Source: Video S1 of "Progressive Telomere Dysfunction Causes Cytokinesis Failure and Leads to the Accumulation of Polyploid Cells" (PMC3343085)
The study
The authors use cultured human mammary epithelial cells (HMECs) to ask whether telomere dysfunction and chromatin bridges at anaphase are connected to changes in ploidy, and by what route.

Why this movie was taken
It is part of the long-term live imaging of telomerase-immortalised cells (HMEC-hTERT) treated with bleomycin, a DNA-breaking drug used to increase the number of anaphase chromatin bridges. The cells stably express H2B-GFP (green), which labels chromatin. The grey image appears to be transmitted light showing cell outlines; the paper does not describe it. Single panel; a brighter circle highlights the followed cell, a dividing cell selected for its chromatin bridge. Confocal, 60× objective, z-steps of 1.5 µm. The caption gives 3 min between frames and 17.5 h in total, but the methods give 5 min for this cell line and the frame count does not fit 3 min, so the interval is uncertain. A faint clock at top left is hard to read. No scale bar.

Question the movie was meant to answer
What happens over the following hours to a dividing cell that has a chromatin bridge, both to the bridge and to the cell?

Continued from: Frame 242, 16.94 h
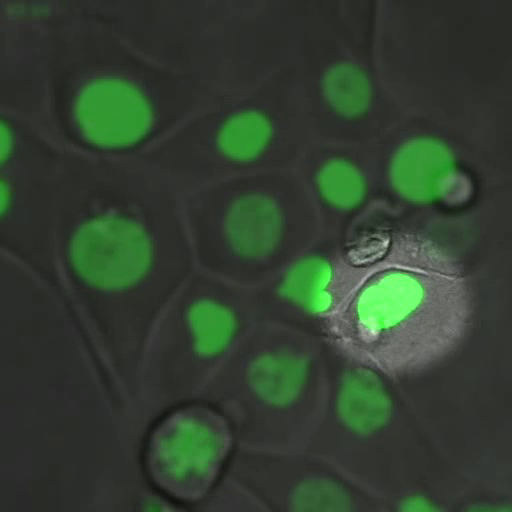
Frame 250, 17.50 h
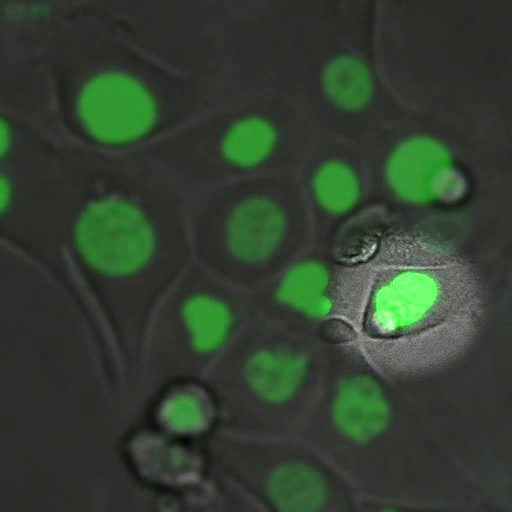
The movie ends with the followed cell still in interphase, holding both sister nuclei behind one border, so failed cytokinesis remains the best explanation of its fate. The cell tightened again around the nuclei and its arched upper edge straightened, another contraction without chromosome condensation. The nuclei stay one overlapping oval with no dividing membrane. The bridge lasted for many hours, and the cell probably ended binucleate with doubled DNA content, though nuclear fusion, the timing of furrow regression and the bridge's part in causing it are unresolved.

The lower mitotic neighbour is probably dying in mitosis. Its chromatin arms merged into one broad, ragged mass pushed to one side while its outline became irregular and blebbed. Within one frame it then became a round body holding most of the visible H2B-GFP in a compact mass and a granular, irregular body with only faint pieces. No separated chromatin masses were seen at any step, which favours death with fragmentation over division, but the jump is abrupt, so a grossly unequal multipolar division is not excluded.

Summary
In division, the spindle separates sister chromatids and a contractile ring closes through a chromatin-free midzone until abscission. Here chromatin remained in that midzone. At 0.00 h a broad H2B-GFP bridge crossed the ingressing furrow, and by 0.21 h it had been narrowed to a strand. The daughters flattened into interphase by 2.46 h, with a partition between them (still clear at 2.88 h). At 4.99–5.97 h their nuclei had teardrop points joined by a fine strand, as expected if trapped chromatin pulled on the nuclear envelopes. The strand was lost from view by 7.66 h, but the points persisted (8.79 h), the nuclei stayed about two nuclear diameters apart, and a thread briefly reappeared between 11.60 and 13.07 h. The nuclei then came together, and by 13.99 h one border enclosed both. The cell contracted and re-spread without chromosome condensation, ending at 17.50 h with one oval chromatin mass. The likely outcome is a binucleate cell with doubled DNA content, produced by furrow regression around a persistent bridge, a route known from other cells (PMC8699595).

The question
The movie answers this partly. The bridge outlasted mitosis by hours: the strand at 4.99–5.97 h and the brief thread before 13.07 h show this best. Whether it finally broke, retracted or was hidden is not visible. The cell probably failed cytokinesis: the partition at 2.88 h, the touching nuclei at 13.07 h and the single border from 13.99 to 17.50 h support this. Furrow regression was never seen directly, because borders vanished and returned between 4.99 and 7.66 h. Overlapping cells, a crowded cluster and saturated H2B-GFP leave some doubt, and nuclear fusion is unproven. One followed cell without a bridge-free control cannot show that the bridge caused the failure.

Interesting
First, the nuclear points sharpened, blunted and re-formed for hours (4.99–11.60 h). They may report changing tension on the bridge; I am moderately sure, since crowding also moulds nuclei. In HeLa cells, strong nuclear deformation requires an intact bridge (PMC12528419). Cutting the bridge by laser while imaging a lamin marker should make the points relax if tension maintains them.

Second, the neighbour that divided before 7.66 h also had a bridge, with H2B-GFP continuous across its furrow for about half an hour. Its dim daughters kept a border between them to the end, one with a lasting spike, so a bridge need not end in a shared cell. A separate bright pair, present from the start, faced each other with a spike and corner at 13.07–14.76 h; my confidence that they are bridged sisters is low, since their division was not filmed. Lineage tracking with a membrane marker and LAP2β, which labels chromatin bridges (PMC12528419), could show what separates the two outcomes.

Third, a lower neighbour held four-armed chromatin from about 15.74 h, then blebbed and became two very unequal bodies by 17.50 h. A multipolar spindle and then death in mitosis look likely, but unequal division is not excluded. Centrin and tubulin imaging with a caspase reporter, following cells from an earlier cytokinesis failure, could distinguish these and show whether extra centrosomes came from doubling.

